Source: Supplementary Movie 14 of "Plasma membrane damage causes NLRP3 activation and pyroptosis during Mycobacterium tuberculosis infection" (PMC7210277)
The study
The authors infect human THP-1 macrophages with Mycobacterium tuberculosis (Mtb) and use time-lapse and correlative microscopy of single cells to study host membrane integrity, inflammasome activation and cell death.

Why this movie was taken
It follows two membrane-damage reporters together in living, infected cells. The cells are PMA-differentiated THP-1 macrophages expressing mNeonGreen-ALG-2 (green; a calcium-binding protein used to report sites of plasma membrane damage, where calcium enters) and Galectin-3-mScarlet (magenta; binds glycosylated proteins normally confined to the inside of phagosomes, used to report ruptured phagosomes). The bacteria are Mtb expressing BFP (blue). No inhibitor or knockdown is mentioned. Single merged panel, confocal. The printed clock runs from 0.00 to 129.50 min in the usable frames; how its zero relates to the addition of bacteria is not stated. The interval for this movie is not given (confocal time lapses in the study were typically taken every 30-45 s). Scale bar 10 µm.

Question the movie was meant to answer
Do the green and magenta signals change their distribution in infected cells over time, and if so, where relative to the bacteria, and when relative to each other?

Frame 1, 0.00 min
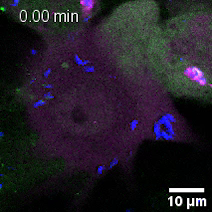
These THP-1 macrophages hold Mtb in phagosomes, membrane compartments whose glycoproteins face the lumen and are normally hidden from cytosolic lectins. From other work, Mtb can break this membrane using its ESX-1 secretion system and the lipid PDIM (PMC7377490). Galectin-3 then reaches the exposed glycans and coats the ruptured compartment. ALG-2 is a cytosolic calcium sensor: when calcium enters through a plasma membrane wound, it binds at the site and helps recruit ALIX and ESCRT-III for repair. It also acts at damaged lysosomes (PMC10907313), so calcium leaking from a damaged phagosome could recruit it too. Following both reporters in one cell tests which membrane fails, where and in what order.

At clock zero the large central macrophage appears largely undamaged at its bacteria. Its Galectin-3 is diffuse, and neither the scattered small groups of bacilli nor the ring-like Mtb aggregate near its edge carries a Galectin-3 coat. Its ALG-2 is faint and mostly diffuse, with a few weak puncta, some beside bacilli, that are too dim to call damage. The neighbouring macrophage, which expresses more ALG-2, already has a Mtb cluster densely coated with Galectin-3, as does another cell at the field edge. Those phagosomes therefore ruptured before filming began. The neighbour's ALG-2 is mostly diffuse, but a thin crescent already lies along one side of the coated cluster. Both damage signals are thus present there from the start, and which came first cannot be known.

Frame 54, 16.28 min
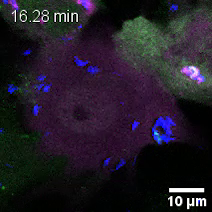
The large macrophage now shows its first localised calcium-type damage response at Mtb. ALG-2 first gathers at about 13.9 min on one side of the ring-like aggregate, the side facing the cell interior and lower margin. It reaches its first peak within about a minute, almost vanishes near 15.7 min and is back by 16.28 min. The rest of the aggregate and the nearby small bacillary groups remain free of it. So brief and restricted a patch suggests a local calcium source, such as a small breach against the bacteria that partly seals and reopens, rather than a cell-wide calcium rise. Whether that membrane is plasma membrane or phagosome cannot be told here.

Galectin-3 stays diffuse in this cell, with no coat at the ALG-2 patch. Lumenal glycans are therefore not detectably exposed: the lesion may be too small or too recent, or the membrane may not be a closed phagosome. In the neighbour, the ALG-2 crescent on the older Galectin-3-coated cluster brightens from about 15.7 min, to roughly one and a half times the surrounding cytosol, so membrane around already exposed bacteria is probably being injured again. The weak ALG-2 puncta near the opposite edge of the large cell come and go without building up.

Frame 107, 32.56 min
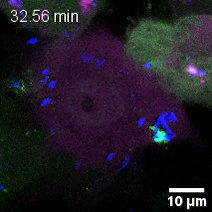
The large macrophage's damage response at the Mtb aggregate has become sustained and stronger. ALG-2 stays on the same inward and lower side, becoming a compact bright mass by about 24 min. By 27 min it also extends slightly beyond the bacteria into the adjoining cytoplasm, while the aggregate's upper part remains free of it. In other cells, ALG-2 at a single small wound usually disperses within minutes. Persistence here therefore suggests that calcium keeps entering, probably because bacterial contact keeps reopening the membrane faster than ESCRT repairs it, although a slowly dissolving repair assembly could look similar.

Galectin-3 remains diffuse more than 16 min after ALG-2 arrived, making "too recent" a weaker explanation for its absence. The lesion may admit calcium but not lectin, or lie in plasma membrane beside the nearby cell margin. The retained cytosolic Galectin-3 argues against gross lysis.

In the neighbour, ALG-2 stays as a bright crescent on the Galectin-3-coated cluster, so the two reporters can share one set of bacteria for many minutes.

ALG-2 puncta beside bacilli at the opposite edge of the large cell brighten modestly from about 24 min, without Galectin-3; their host cell is uncertain.

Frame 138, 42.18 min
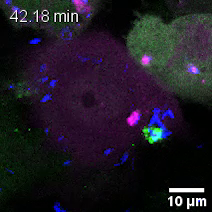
The large macrophage now shows two distinct damage signals only micrometres apart. A small bacillary group beside the aggregate is bare at 32.93 min, densely coated with Galectin-3 at 33.30 min and stays coated. The neighbour's edge bacilli follow more gradually, weakly at 36.63 min and strongly by 38.85 min. These phagosomes probably rupture abruptly, exposing lumenal glycans that capture Galectin-3 from the cytosol.

Neither rupture shows detectable ALG-2 accumulation. A phagosome's small calcium store might give only a brief signal, which could be missed between frames or against the neighbour's bright diffuse ALG-2. The neighbour's ALG-2 crescent on its older coated cluster disappears by about 36 min as those bacteria leave the focal plane, and stays faint after they return near 40 min, so that response has probably subsided.

At the aggregate, ALG-2 instead persists and spreads as a ragged mass beyond the bacteria toward the cell interior, still without Galectin-3. The coat nearby shows that this cell's Galectin-3 is available and working, so its absence here reflects the lesion. That favours continuing calcium entry through damaged plasma membrane, though a small phagosomal leak remains possible. Retained diffuse Galectin-3 still argues against lysis.

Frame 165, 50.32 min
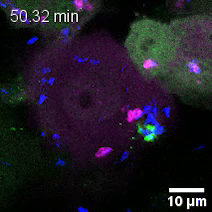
Phagosomes in the large macrophage keep rupturing one at a time. A bacillary group near its lower margin, uncoated at 43.66 min, is densely coated with Galectin-3 by 44.77 min and stays so, while bacilli a few micrometres away remain bare. This staggered timing points to a trigger local to each phagosome rather than a cell-wide one. Again, no ALG-2 gathers there in the sampled frames. The earlier coated group now lies against the upper part of the aggregate, but the aggregate itself still gains no Galectin-3.

At the aggregate, ALG-2 persists but is being reorganised: from about 46 min the dense mass opens into patches and strands around bacteria, with small puncta in the adjoining cytoplasm. Damage and repair may be shifting between sites, with some patches dispersing and others renewed. The puncta could be detached repair membrane or separate small lesions. The cell still retains diffuse Galectin-3, so the damage remains contained.

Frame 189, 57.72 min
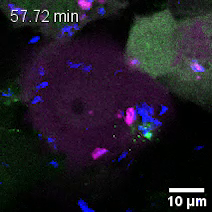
The large macrophage's calcium-type damage response at the Mtb aggregate is contracting. ALG-2 thins from patches around several bacteria, mostly after about 52 min, to one bright focus at the lower margin with weaker strands, while more small puncta lie in the adjoining cytoplasm. Repair is probably gaining on injury over much of this site, with the remaining focus marking where calcium still enters. The puncta fit ALG-2-bearing membrane shed or internalised during repair, though small separate wounds remain possible. The bacteria stay in focus, but some ALG-2 could have left the optical plane.

The aggregate still carries no Galectin-3, so fading ALG-2 does not lead to detectable phagosome rupture here. The two coated groups keep their coats, one turning against the aggregate, as expected if exposed glycans stay lectin-bound. No other bacilli become densely coated.

The neighbour's edge bacilli lose most of their Galectin-3 signal by 54 min, but that cell is also changing shape, so they probably moved out of focus rather than resealing.

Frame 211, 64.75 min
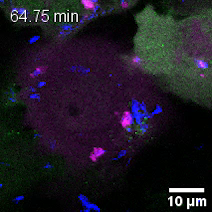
The large macrophage is losing its concentrated ALG-2 response while another phagosome ruptures about 35 µm away. Bacilli near the cell margin opposite the aggregate gain the first faint Galectin-3 at about 60-61 min, clear patches by 62.53 min and an uneven but obvious coat by 64.75 min, while neighbours a few micrometres away stay uncoated. This third staggered rupture supports a trigger local to each phagosome. Unlike the two earlier ones in this cell, each coated between one frame and the next, this coat builds over several minutes. Glycans may be exposed piecemeal, although these bacilli also move through focus, and again no ALG-2 gathers there.

At the aggregate, the bright ALG-2 focus weakens by 59.20 min, recovers briefly near 61 min and then breaks into faint puncta. Repair is probably outpacing renewed injury. The brief recovery could be a reopened lesion, but signals elsewhere also brighten then, so a focus shift is possible. The aggregate's continued lack of Galectin-3 and the retained cytosolic pool argue for contained damage rather than lysis.

The neighbour's edge bacilli regain Galectin-3 signal, supporting movement through focus rather than resealing.

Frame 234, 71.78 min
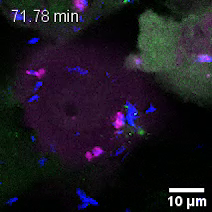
The large macrophage's damage response at the Mtb aggregate has reignited, so the apparent winning of repair in my last note was only temporary. ALG-2 gathers at the upper, inward tip of the aggregate by about 67 min, a part that had mostly stayed free of it, and persists there. At the lower margin, the faint puncta give way to a compact round focus that builds from about 65 min, is brightest near 70 min and is weaker and flickering by 71.78 min. Two sites several micrometres apart lighting up within minutes suggests that the bacteria keep opening small new lesions, each repaired locally. The aggregate still gains no clear Galectin-3 coat.

The phagosome that ruptured last, opposite the aggregate, goes from a patchy to a dense coat by about 67 min. Its Galectin-3 then resolves into lobes at either end of the bacilli, and the coated group near the lower margin also separates into two. Ruptured membrane is probably collapsing or being pulled off the bacteria, exposing them further to cytosol. Nearby bacilli remain bare, and diffuse Galectin-3 is retained, so the cell has not lysed.

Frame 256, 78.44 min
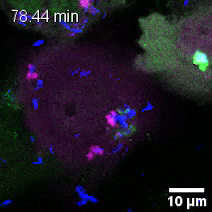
The neighbouring macrophage now mounts an abrupt, strong calcium-type damage response at its Galectin-3-coated Mtb cluster. ALG-2 is absent there at 72.89 min, gathers on one side of the bacteria from about 73.4 min, covers most of the cluster by 75.11 min and then forms a lobe projecting beyond them. This response begins long after the phagosome ruptured and far exceeds the weak crescent seen on the same cluster in the first half hour, so ALG-2 can return to bacteria that already carry Galectin-3. Bacteria exposed by the old rupture have probably made a new lesion, perhaps in nearby plasma membrane, though a fresh phagosomal leak is possible. Its greater brightness partly reflects this cell's higher ALG-2 expression. The Galectin-3 coat, already weaker than at the start, stays detectable under the ALG-2.

In the large macrophage, the aggregate's lower ALG-2 focus disperses into weak strands while patches spread among its upper bacteria, consistent with continued injury and repair at shifting sites, still without a clear Galectin-3 coat. Both cells keep their diffuse reporters, so neither has lysed.

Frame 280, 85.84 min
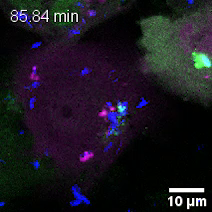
The large macrophage's damage response keeps shifting between sites on the Mtb aggregate rather than resolving. ALG-2 patches among the upper bacteria condense into one compact focus that strengthens from about 82 min, while the lower bacteria keep only weak strands. This fits repeated, locally repaired lesions, with the main calcium source now probably at the upper end. A faint Galectin-3 speck recurs on the lower bacteria but is too weak to call a coat.

The ruptured phagosome beside the aggregate is being remodelled: its dense Galectin-3 mass becomes lobed by 83.62 min, then breaks into two smaller pieces, probably as ruptured membrane fragments or detaches. The lower-margin coat instead becomes compact, so its earlier separation was probably reversible folding or rotation.

The neighbour's ALG-2 response lasts over ten minutes, its bright mass now extending beyond one side of the bacteria. Calcium entry or a slowly dissolving repair assembly could sustain it. Both cells retain diffuse reporters, arguing against lysis.

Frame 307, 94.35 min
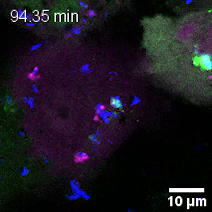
The large macrophage keeps up its calcium-type damage response at the upper bacteria of the Mtb aggregate. ALG-2 spreads from one focus over most of this group by about 87 min, stays strong until about 93 min and dims modestly at 94.35 min. A pale overlap on these bacteria hints at Galectin-3, but it is only slightly above the cell's diffuse level and far below the coats a few micrometres away. The lesion therefore still appears to admit calcium without exposing many lumenal glycans.

The aggregate is also coming apart: its upper and lower groups separate from the middle, probably through movement of the surrounding membrane and cytoplasm. The lower group retains only weak ALG-2, so the main injury remains at the upper end.

The neighbour's strong ALG-2 response has lasted about 20 min without dispersing, consistent with continuing injury or a stable repair assembly. Other bare bacilli gain no dense Galectin-3 coat, and both cells retain their diffuse reporters, so damage remains local.

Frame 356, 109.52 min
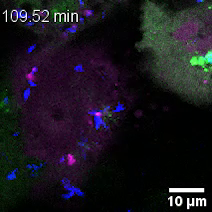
The large macrophage sustains its damage response at the upper bacteria of the Mtb aggregate until about 104 min, then loses part of it, while a second response returns at the lower group, strongest near 104-108 min. Both drop abruptly by 109.52 min as this side of the cell draws inward. Faint, rounded Galectin-3-containing bodies appear at the margin beside the aggregate from about 108.8 min and lie just outside it by 109.52 min. These could be blebs or shed fragments, perhaps an early sign of failing membrane or cortex, although ordinary retraction is possible. The lower bacteria and the neighbour also dim then, so some of the ALG-2 drop is probably a focus shift rather than dispersal through repair. Retained diffuse Galectin-3 still argues against lysis.

No Galectin-3 coat develops on the upper bacteria. At the lower-margin phagosome, the Galectin-3 mass becomes lobed and separates from most bacilli, consistent with ruptured membrane peeling away and leaving them in cytosol.

The neighbour's strong ALG-2 response, now about 35 min old, rounds into a chain of lobes beside its bacteria, probably ALG-2-rich membrane bulges or vesicles. The Galectin-3 signal on these bacteria weakens from about 100 min toward the cell's diffuse level.

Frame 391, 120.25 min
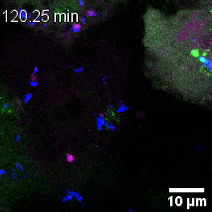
The large macrophage is dying by lysis: its plasma membrane has failed beyond repair and its cytosol is leaking out. From 109.89 to 111 min its margin breaks into rounded, swelling lobes and clear spaces open inside. Diffuse Galectin-3 falls to about half by 112-114 min and to roughly a fifth to a third by 120.25 min. The neighbour dims only slightly, in one early step, and most of this cell's bacteria stay in focus, so bleaching or focus drift cannot explain the loss. This makes the bodies seen at 109.52 min more likely early blebs than ordinary retraction.

Losing a protein this size over several minutes could follow gasdermin pores and rupture (pyroptosis), perhaps triggered by potassium efflux through the persistent lesions at the aggregate. No inflammasome or gasdermin reporter is present, and direct tearing by Mtb or another necrosis would look similar here. Glycan-bound Galectin-3 survives as a compact body near the lower margin, while the other coats dim. ALG-2 remains only as scattered puncta at the aggregate.

The neighbour's ALG-2 recedes from part of its bacteria into a rounded lobe beside them. Its visible bacteria now carry no Galectin-3 above the diffuse level, so their old coat has been lost, dispersed or moved out of view. That cell remains intact.

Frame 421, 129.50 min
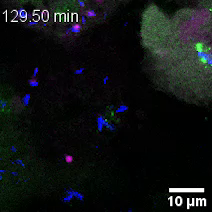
The large macrophage is now an inert remnant, while its neighbour is still alive and still holds ALG-2 at its bacteria. The last haze of Galectin-3 keeps draining from the lysed cell, leaving the glycan-bound body near the lower margin and a fading trace beside the bacilli opposite the aggregate. ALG-2 puncta at the aggregate hardly move and none build up. With its cytosolic pool largely gone the cell can recruit little more, so these are probably calcium-bound repair remnants on membrane. The Mtb keep their BFP and positions, though this does not show whether they are viable.

In the neighbour, the rounded ALG-2 lobe separates from the cluster at about 122 min, then elongates against the bacteria. A second ALG-2 patch, left on the bacteria by that split, holds its brightness but gradually shrinks. This fits a slowly dissolving repair assembly or injury confined to fewer sites, and shows no clear new wound. Some 55 min after its strong response began, the cell's retained diffuse reporters and mobile margin show that prolonged ALG-2 recruitment need not lead quickly to lysis; in the large cell, about 95 min separated the two.

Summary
Mtb damages host membranes in ways reported separately here. Galectin-3 captures glycans exposed when a phagosome ruptures, and ALG-2 gathers where calcium enters and helps recruit ESCRT repair. Some phagosomes in neighbouring cells had ruptured before filming, and one coated cluster in the neighbour also carried a weak ALG-2 crescent, brighter from about 16 to 34 min. In the large macrophage, ALG-2 collected at one side of the Mtb aggregate from about 13.9 min. It then moved between sites and waned and returned until about 108 min, as expected if new lesions and local repair kept competing. Meanwhile small phagosomes ruptured one by one: two gained Galectin-3 coats within one frame, at 33.30 and about 44.8 min, and a third gradually from 60 to 67 min. The neighbour mounted a much stronger ALG-2 response at its already coated cluster from about 73.4 min, and the Galectin-3 on its visible bacteria later faded to the diffuse level. The large macrophage retracted and probably blebbed from 108.8 min, then lost half its diffuse Galectin-3 by 112-114 min and most of it by 120 min, showing lysis. Pyroptosis is a plausible cause but was not measured. The neighbour remained intact at 129.50 min.

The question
Both reporters redistribute from cytosol to Mtb, and this movie shows that clearly. Their order is answered only partly. At the aggregate, ALG-2 accumulates on restricted parts of the bacteria from about 13.9 min, with no sustained Galectin-3 coat afterwards. Small bacillary groups gain Galectin-3 without detectable ALG-2 (33.30, 44.77 and 60-67 min). In the neighbour's cluster both signals are present at 0.00 min, so which came first is unknown; the strong ALG-2 wave at 73.4-75.11 min came to bacteria already coated. The two damage signals are therefore separable in place and time. The study's Supplementary Movie 15, with the same reporters, shows a large aggregate gaining Galectin-3 before strong ALG-2, so no single order holds. Without a membrane or calcium marker, this movie does not prove that ALG-2 marks plasma membrane, and brief recruitment could fall between frames.

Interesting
1. In the large macrophage, strong ALG-2 occurs at the big aggregate, while small groups gain only Galectin-3. Clumps may injure plasma membrane more effectively through extended contact. Confidence is low to moderate, with one aggregate. Test by comparing single-cell and clumped Mtb, with and without ESX-1, using a plasma membrane marker and calcium imaging.

2. Galectin-3 coats become lobed, fragment or separate from bacilli (from about 70 min), and the neighbour's visible bacteria end without a coat. Ruptured membrane is probably stripped away, so losing a coat need not mean resealing. The remodelling is clear in the large cell, but its mechanism is uncertain, and part of the neighbour's cluster lies near or beyond the field edge. Test with correlative electron microscopy and LC3 or ubiquitin reporters.

3. The large macrophage survived about 95 min of recurrent ALG-2 before lysis, and the neighbour was intact after about 55 min of strong ALG-2. Repair may delay death, and the neighbour's higher ALG-2 expression might help. Confidence is low, since the neighbour may simply lyse later. Test by titrating ALG-2, depleting ALIX or gasdermin D, inhibiting NLRP3 and tracking ASC specks.

